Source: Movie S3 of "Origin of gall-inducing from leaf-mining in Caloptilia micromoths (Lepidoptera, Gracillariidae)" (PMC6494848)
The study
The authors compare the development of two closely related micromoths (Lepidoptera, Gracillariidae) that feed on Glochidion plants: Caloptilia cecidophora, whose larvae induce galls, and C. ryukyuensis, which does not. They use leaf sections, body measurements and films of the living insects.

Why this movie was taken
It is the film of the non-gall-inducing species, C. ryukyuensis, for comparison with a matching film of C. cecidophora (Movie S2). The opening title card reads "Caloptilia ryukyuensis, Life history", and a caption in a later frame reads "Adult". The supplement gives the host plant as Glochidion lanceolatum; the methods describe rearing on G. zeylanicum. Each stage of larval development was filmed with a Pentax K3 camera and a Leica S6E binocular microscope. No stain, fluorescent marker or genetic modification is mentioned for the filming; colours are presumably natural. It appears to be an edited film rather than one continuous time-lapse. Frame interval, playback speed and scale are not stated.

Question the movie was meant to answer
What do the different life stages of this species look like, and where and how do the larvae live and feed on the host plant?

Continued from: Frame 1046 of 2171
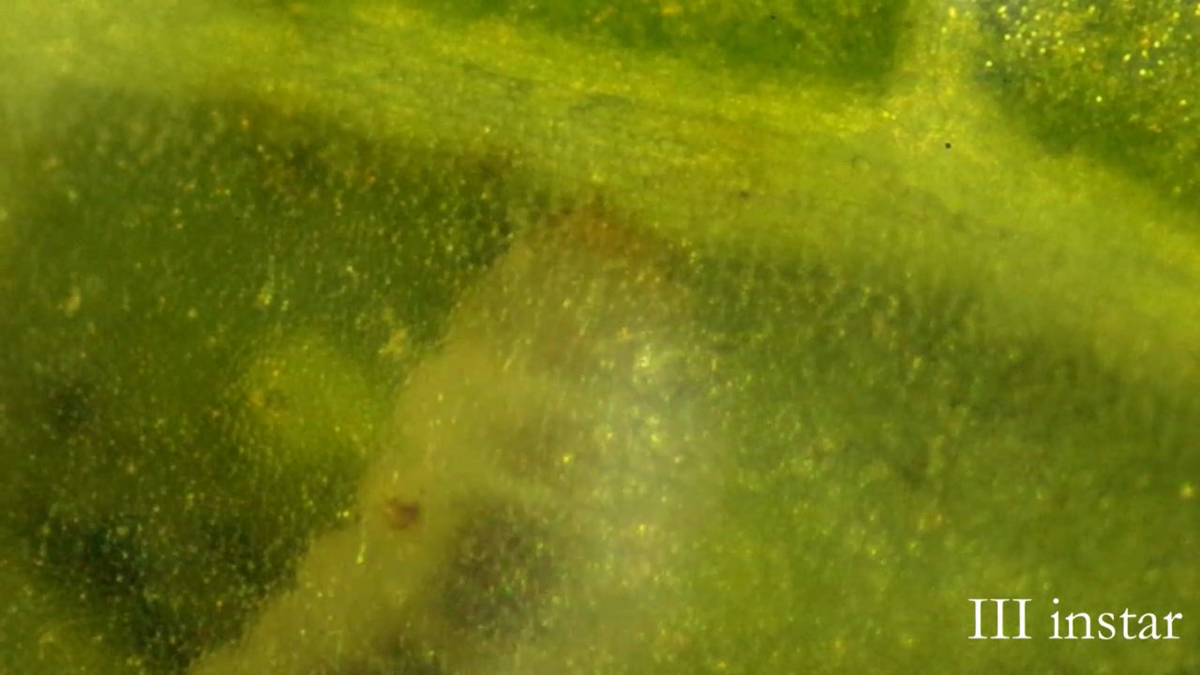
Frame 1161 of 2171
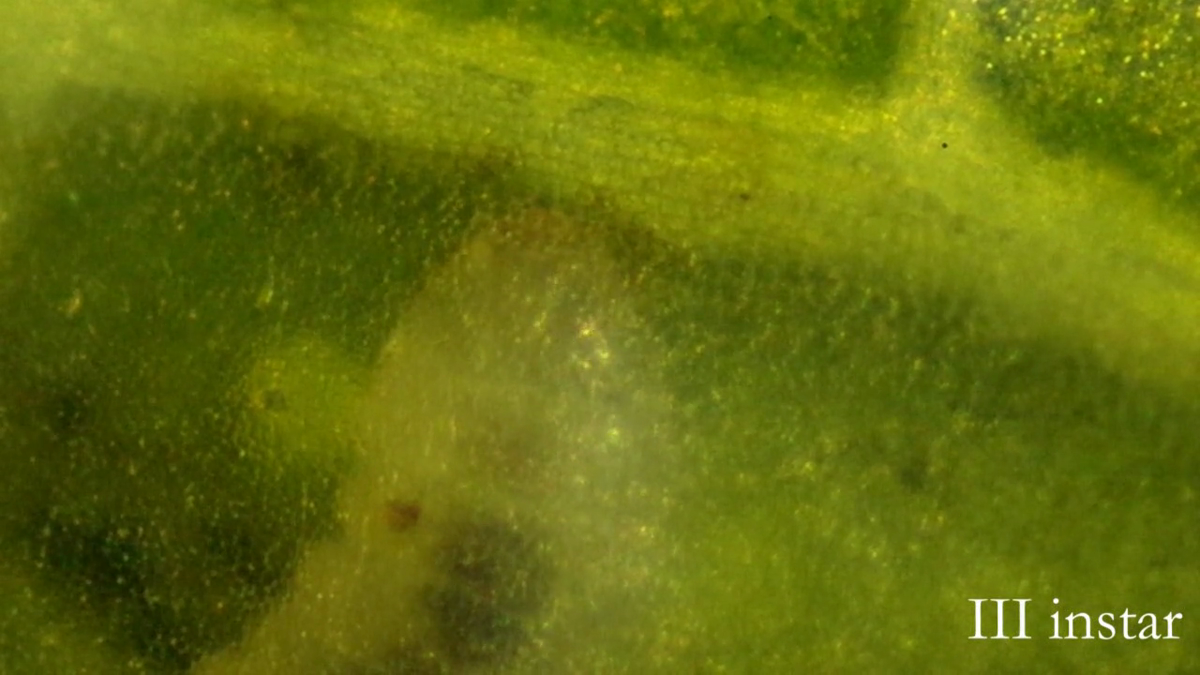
The third-instar larva is sweeping its forebody across the feeding area beneath the leaf roof, with its rear as the anchor. The brown-tipped head swings sideways along the vein, then returns part of the way, and throughout the swing its dark tip repeatedly sharpens and fades, roughly every 12 frames. The head is probably nodding, or the mandibles opening and closing, as the forebody travels. The thorax swings with it, bulging toward a neighbouring pale patch, probably leftover tissue, while the dark gut region farther back stays nearly in place. Body-wall muscles probably bend the soft front segments, using the rest of the body as a hydrostatic prop.

The pebbled epidermis and the brown spot hold still as the flank slides past, so the spot probably belongs to the leaf roof, and the roof remains a separate cover. Such a sweep would let the mouthparts reach mesophyll across an arc without the larva crawling, but the first instar swept too, so the movement itself does not prove chewing. No bite or newly cleared tissue is resolved, and the vein still looks undamaged.

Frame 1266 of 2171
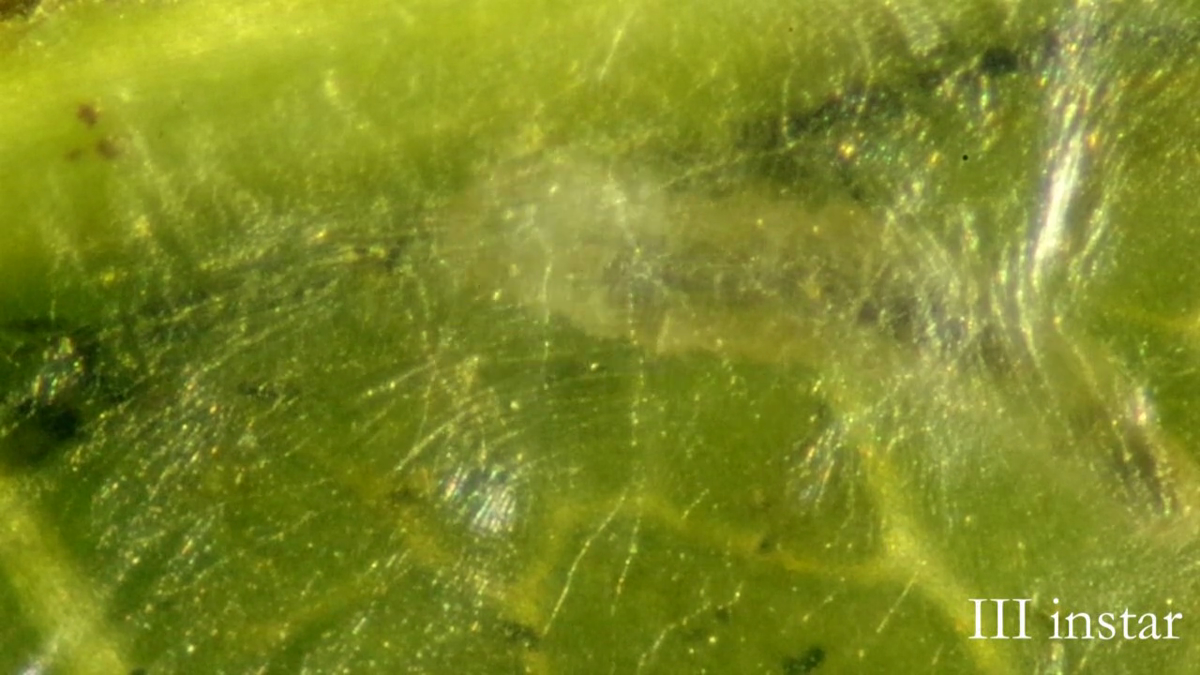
The third-instar larva is probably spinning silk onto the roof of its mine, drawing that detached epidermis into folds. In this wider view of a mine, perhaps another individual's, the forebody swings repeatedly between the thick vein and the open mine. It starts bent to the vein, crosses to bend the other way over the open mine, and returns; it touches the vein side again about every 35 to 40 frames, with a smaller middle swing and a wider last one. The dark-gutted rear stays anchored beneath a cluster of ridges.

Fine lines cross over the body and fan across the mine, and the ridges converge near the larva's rear. In related gracillariids, silk contracts as it dries and buckles the loosened epidermis, giving the larva a roomier, tent-like chamber; another Glochidion-feeding Caloptilia also turns its blotch mine into a tentiform one (PMC12895181). Here the lines could be silk or simply creases, no thread is seen leaving the head, and the folds do not visibly tighten. The earlier third-instar sweep, which I read as feeding reach, could therefore also have been spinning.

Green tissue and side veins remain below, so much mesophyll here is still uneaten.

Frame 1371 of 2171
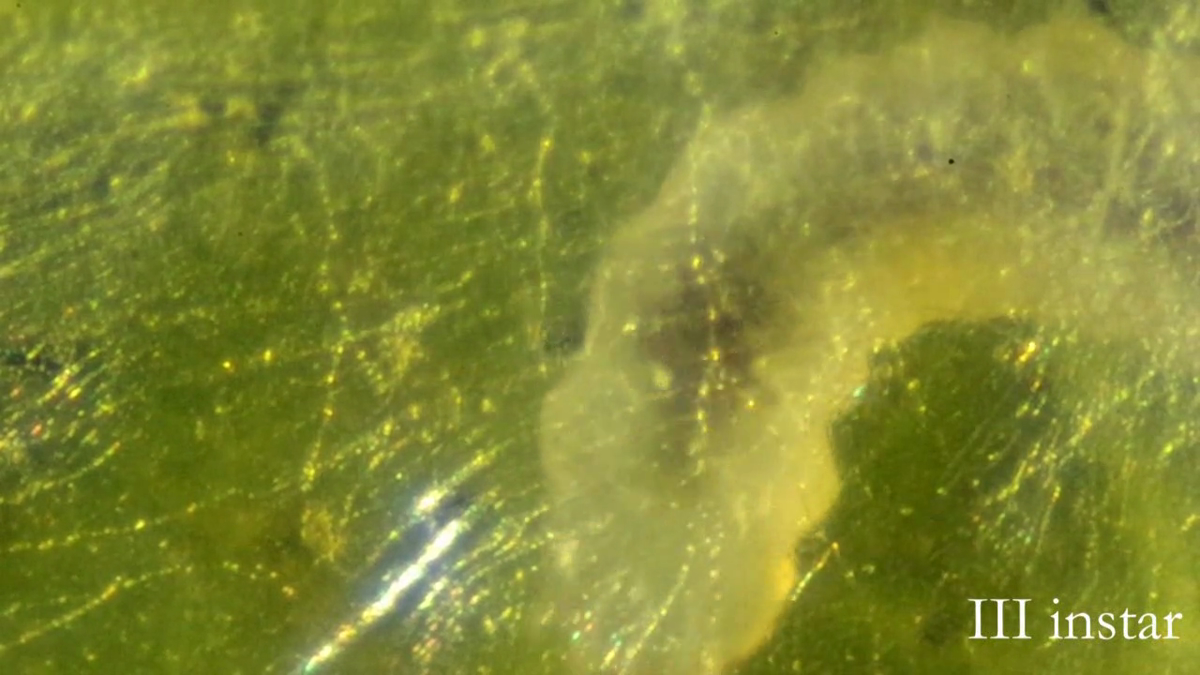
The third-instar larva keeps swinging its forebody in a regular back-and-forth rhythm, most likely laying silk across the mine roof. In this closer view, probably of the same larva, it stretches out nearly straight, curls its front end sharply toward its yellowish flank, and repeats this about three times, once every 33 frames or so, while the rear stays anchored. The swept leaf tissue stays evenly green, with no new feeding patch, which favours spinning over feeding. The head leaves the view at the fullest bends, however, and no thread is visible.

The beaded lines and bright ridge keep their places over the moving body, so they belong to the roof or to silk already attached to it. The ridge grows brighter, which a steepening fold could explain, but the whole view brightens as well, so tightening cannot be judged.

When the body straightens, a small translucent peg projects from the yellowish side near a squarish pale outline. These are probably legs or prolegs, fitting a caterpillar body built to grip. The dark gut patch shifts with each bend, probably as the soft segments are compressed and stretched.

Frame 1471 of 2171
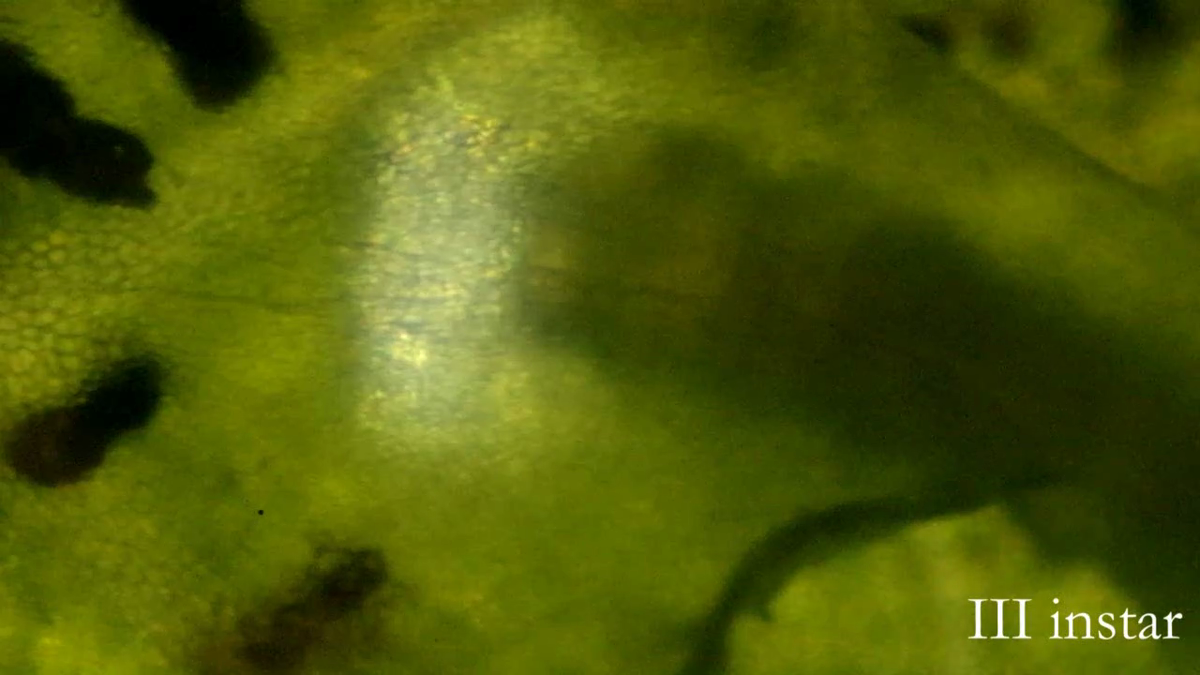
The third-instar larva is probably feeding as a chewer inside a roofed mine, and this new view gives better evidence for that diet. A bright patch, where the leaf lets more light through, lies against the curved front of its body; the larva has probably thinned the tissue there. Thick, separate dark lumps lie beyond it and stay put. They are probably frass pellets of solid plant remains, unlike the thin dark line behind the sap-feeding stages, although patches of dead tissue are possible.

For nearly all of the interval the larva holds its forebody in a curve and makes only small forward and backward shifts, so its mouthparts may be working one spot, but no bite is resolved and the patch does not clearly grow. The pebbled epidermis remains continuous over its front.

The film then jumps to a later moment at the same place. The larva is straighter and drawn back, which exposes more of the bright patch, and the roof is creased, with a curled, cut or torn edge beside the body. Since this happened off camera, the opening was probably made by hand for filming and cannot be called an exit cut.

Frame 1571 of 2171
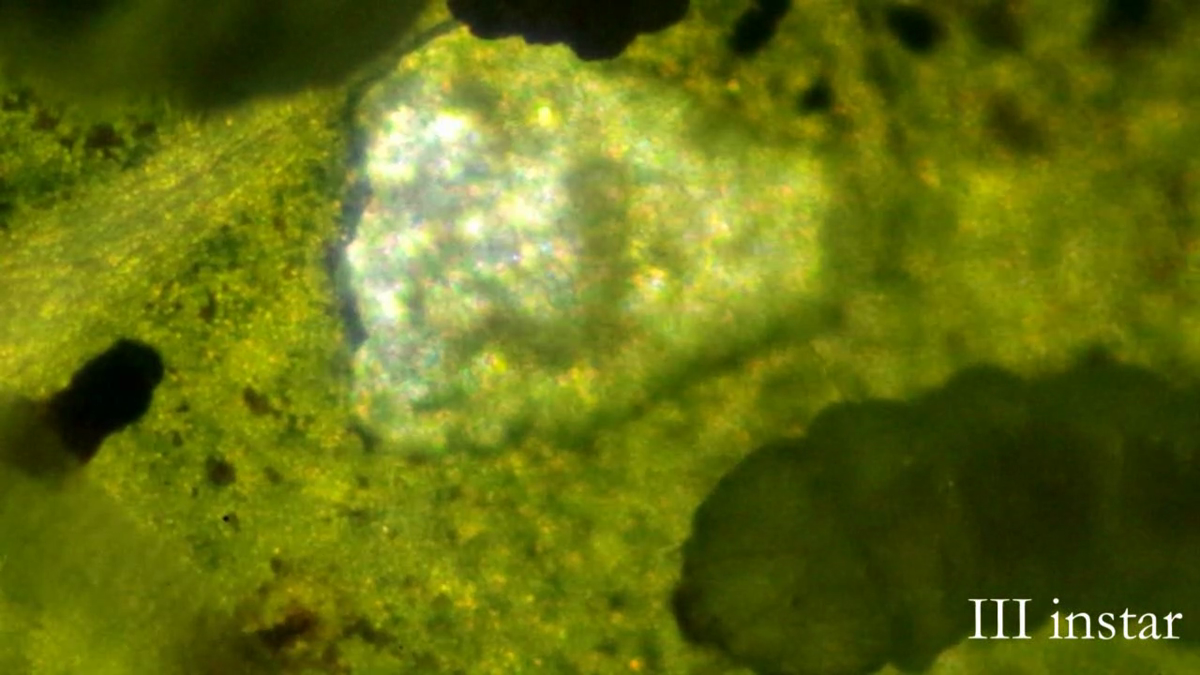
The third-instar larva, its roof now opened, backs away from a sharply bounded hollow that it probably ate into the leaf. The film cuts from the roofed mine to the open one, and a dark, blurred object then slides clear of the scene, so the roof was almost certainly peeled back for filming rather than cut by the larva. The pebbled epidermis is gone, and blurred flaps border speckled green mesophyll.

The pale hollow lies where the larva's front end had been and matches the bright patch seen through the roof. Its far margin is scalloped, as a row of bites would leave it, and a less cleared step lies on the side where the larva rested. Its tissue is probably thinned nearly to the opposite epidermis, the clearest sign so far of bulk feeding on mesophyll. Two dark lumps have gone with the roof while others remain, which favours loose frass over dead tissue.

The larva first reaches over the hollow, then withdraws and swings its forebody aside within a short time, probably disturbed by exposure. It then edges forward slightly and stays nearly still, its segments bulging. The hollow does not grow, so no feeding is seen here.

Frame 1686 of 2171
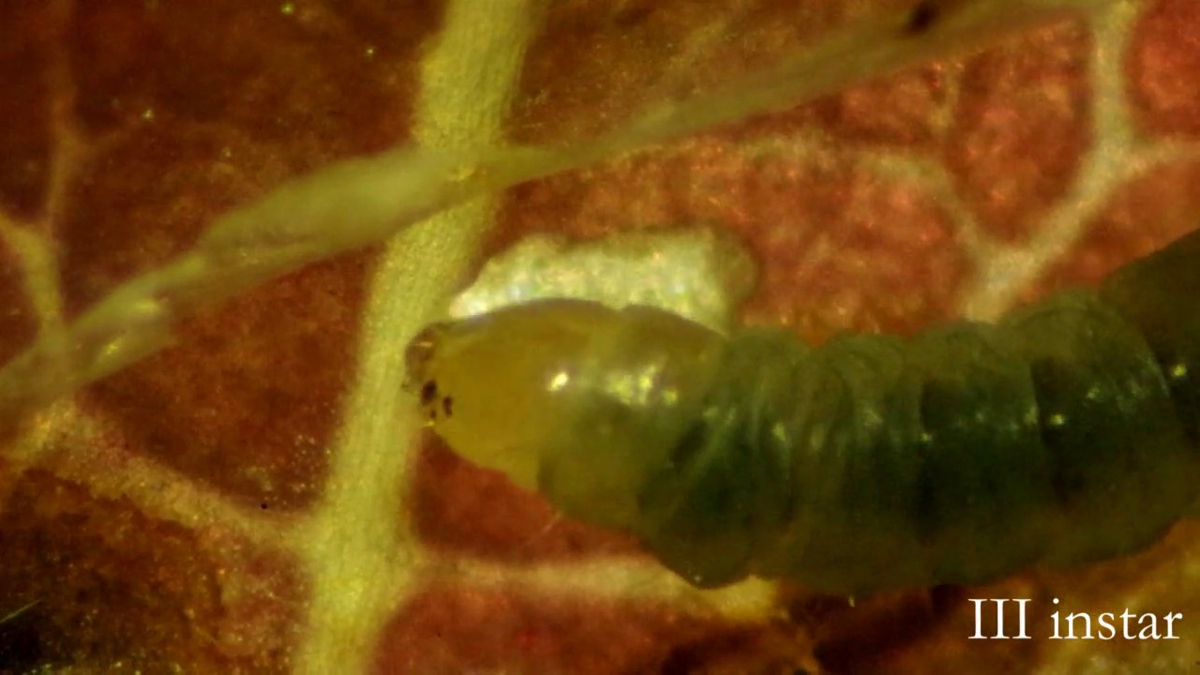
The exposed third-instar larva is probably grazing soft leaf tissue beside a thick vein. This view shows a leaf with red pigment, perhaps with a different individual. The pale patch along its flank has lost the pigmented tissue but ends sharply at the vein, so the larva probably ate the mesophyll there, nearly to the far epidermis, and spared the tougher strand. Its gut is dark green despite the red leaf, as expected if it swallows chloroplasts along with the pigmented cells.

The head nods and rolls in short bouts with its mouth end held near the vein. On top of this the forebody swings slowly away from the patch along the vein while the thorax arches over the eaten area, then swings back more quickly and uncovers the patch again. The rear stays anchored. The patch's outer edge does not advance and no bite is resolved, so this could be feeding, probing or spinning.

Two dark spots on the head are probably stemmata, the larval eyes; some marks I called third-instar mouthparts may have been these. The twisted cord over the vein is perhaps bundled silk or rolled roof epidermis. No obvious gall-like swelling appears.

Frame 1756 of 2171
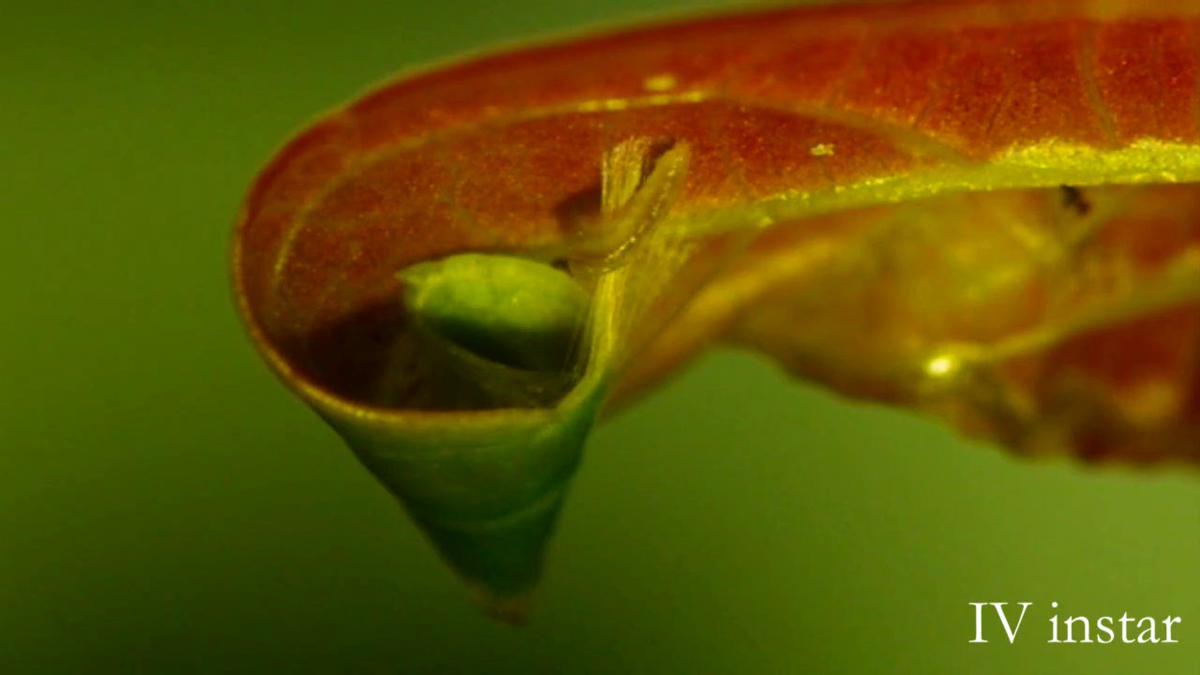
The fourth-instar larva has turned the leaf into an external shelter and is still binding it. The blade tip is coiled into a hanging cone, and pale strands run from the leaf face near the midrib to the cone's rim, fanning out where they attach, as silk bands do. A slender, translucent caterpillar shuttles along them: its forebody reaches the leaf face, swings down toward the rim and returns, four round trips in this view at about 17 frames each, while its rear stays beside the coil. Each trip probably adds silk, though single threads are not resolved.

In other leaf-rolling caterpillars, silk spun under tension contracts as it dries, so many short passes of the head add up to enough force to bend a leaf. The same kind of rhythm makes the earlier third-instar spinning more plausible. Another Glochidion-feeding Caloptilia leaves its tentiform mine and rolls the tip of a neighbouring leaf (PMC12895181), so this may be a fresh leaf too.

The plump green form inside never moves and is probably an inner leaf coil. The cone itself keeps its shape, so most of the rolling happened earlier or is too slow to see here. The curvature looks mechanical, with no obvious gall-like swelling. Feeding inside is likely, as in related Caloptilia, but is not visible.

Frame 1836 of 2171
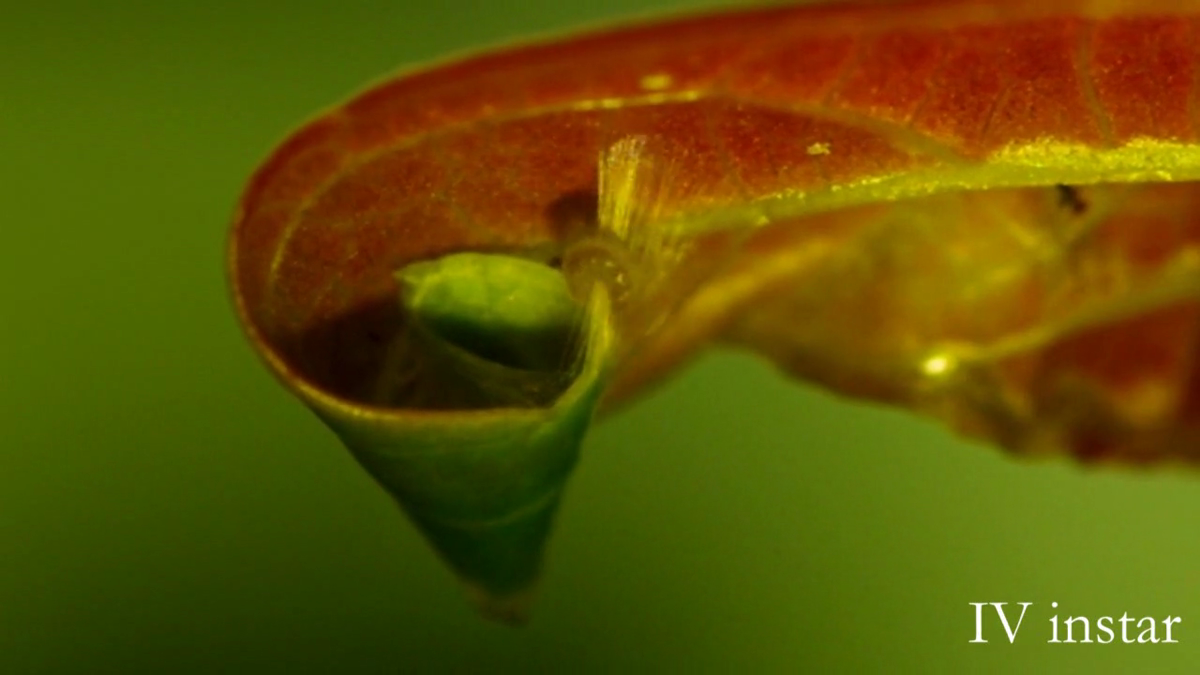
The fourth-instar larva is almost certainly binding its shelter with silk, and the closer view shows how it spreads the band. It reaches the leaf face five times and swings back down toward the rim after each reach, at much the same pace as before, about 16 to 20 frames per round trip. Its upper contact point moves from one end of the attachment to the other and partly back, so the fan is widened pass by pass. It finishes curled between the two surfaces, and its rear stays anchored beside the coil.

Each pass probably fixes a thread at one surface and draws it to the other, so the fanned band is many crossings bundled together. Single new threads are not resolved, and the cone and leaf face keep their spacing, so contraction is probably slow and cumulative. This two-point rhythm resembles the third-instar swings, strengthening the spinning interpretation there. The larva's body shows no dense green gut, so it may have fed little recently, perhaps around its moult or while building.

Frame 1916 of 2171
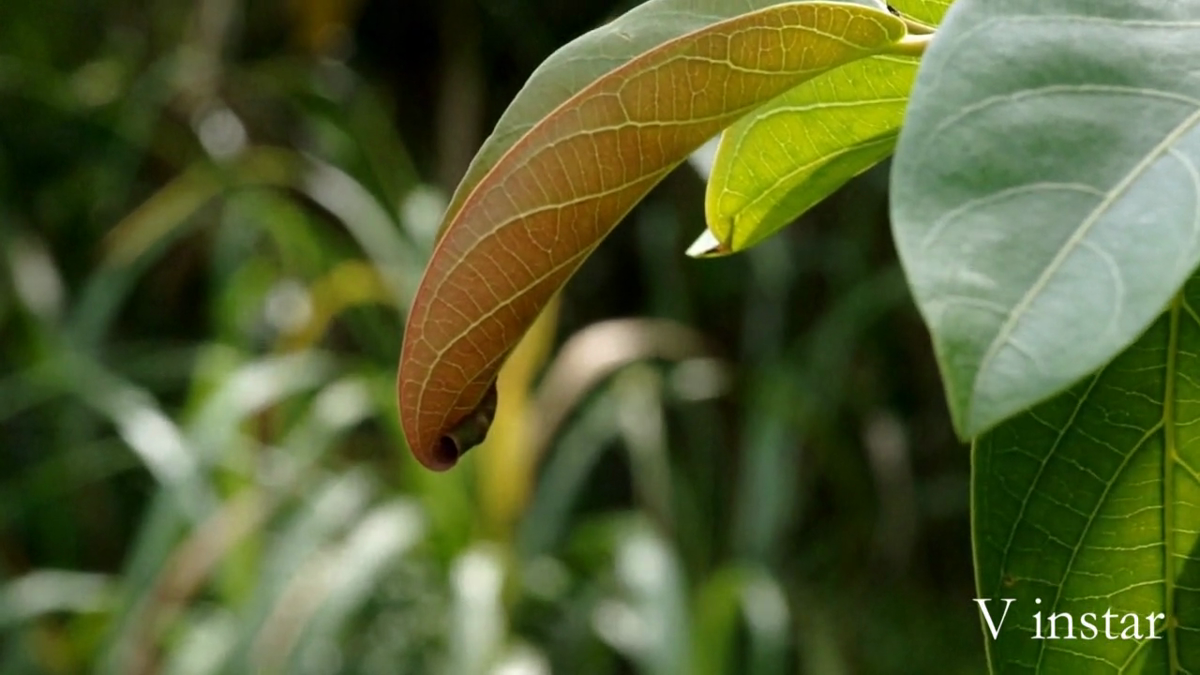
The fifth-instar larva probably lives in a rolled leaf tip, continuing the sheltering habit built in the fourth instar, although the animal itself is hidden. On this outdoor shoot, the tip of a young, still reddish leaf curls into a short tube with a dark, open end. The rest of the blade keeps a regular vein network with no obvious gall-like swelling or large eaten area. Damage therefore seems confined to the tip, as expected if the larva grazes the inner walls of its own roll, though no feeding marks or frass can be seen.

The roll becomes clearer only through refocusing and does not tighten, so it was made earlier, presumably held by silk too fine to resolve here. Enclosure probably protects the soft caterpillar from drying and enemies while it eats. The leaf's persistent red colour suggests that shelters are made while blades are young and pliable.

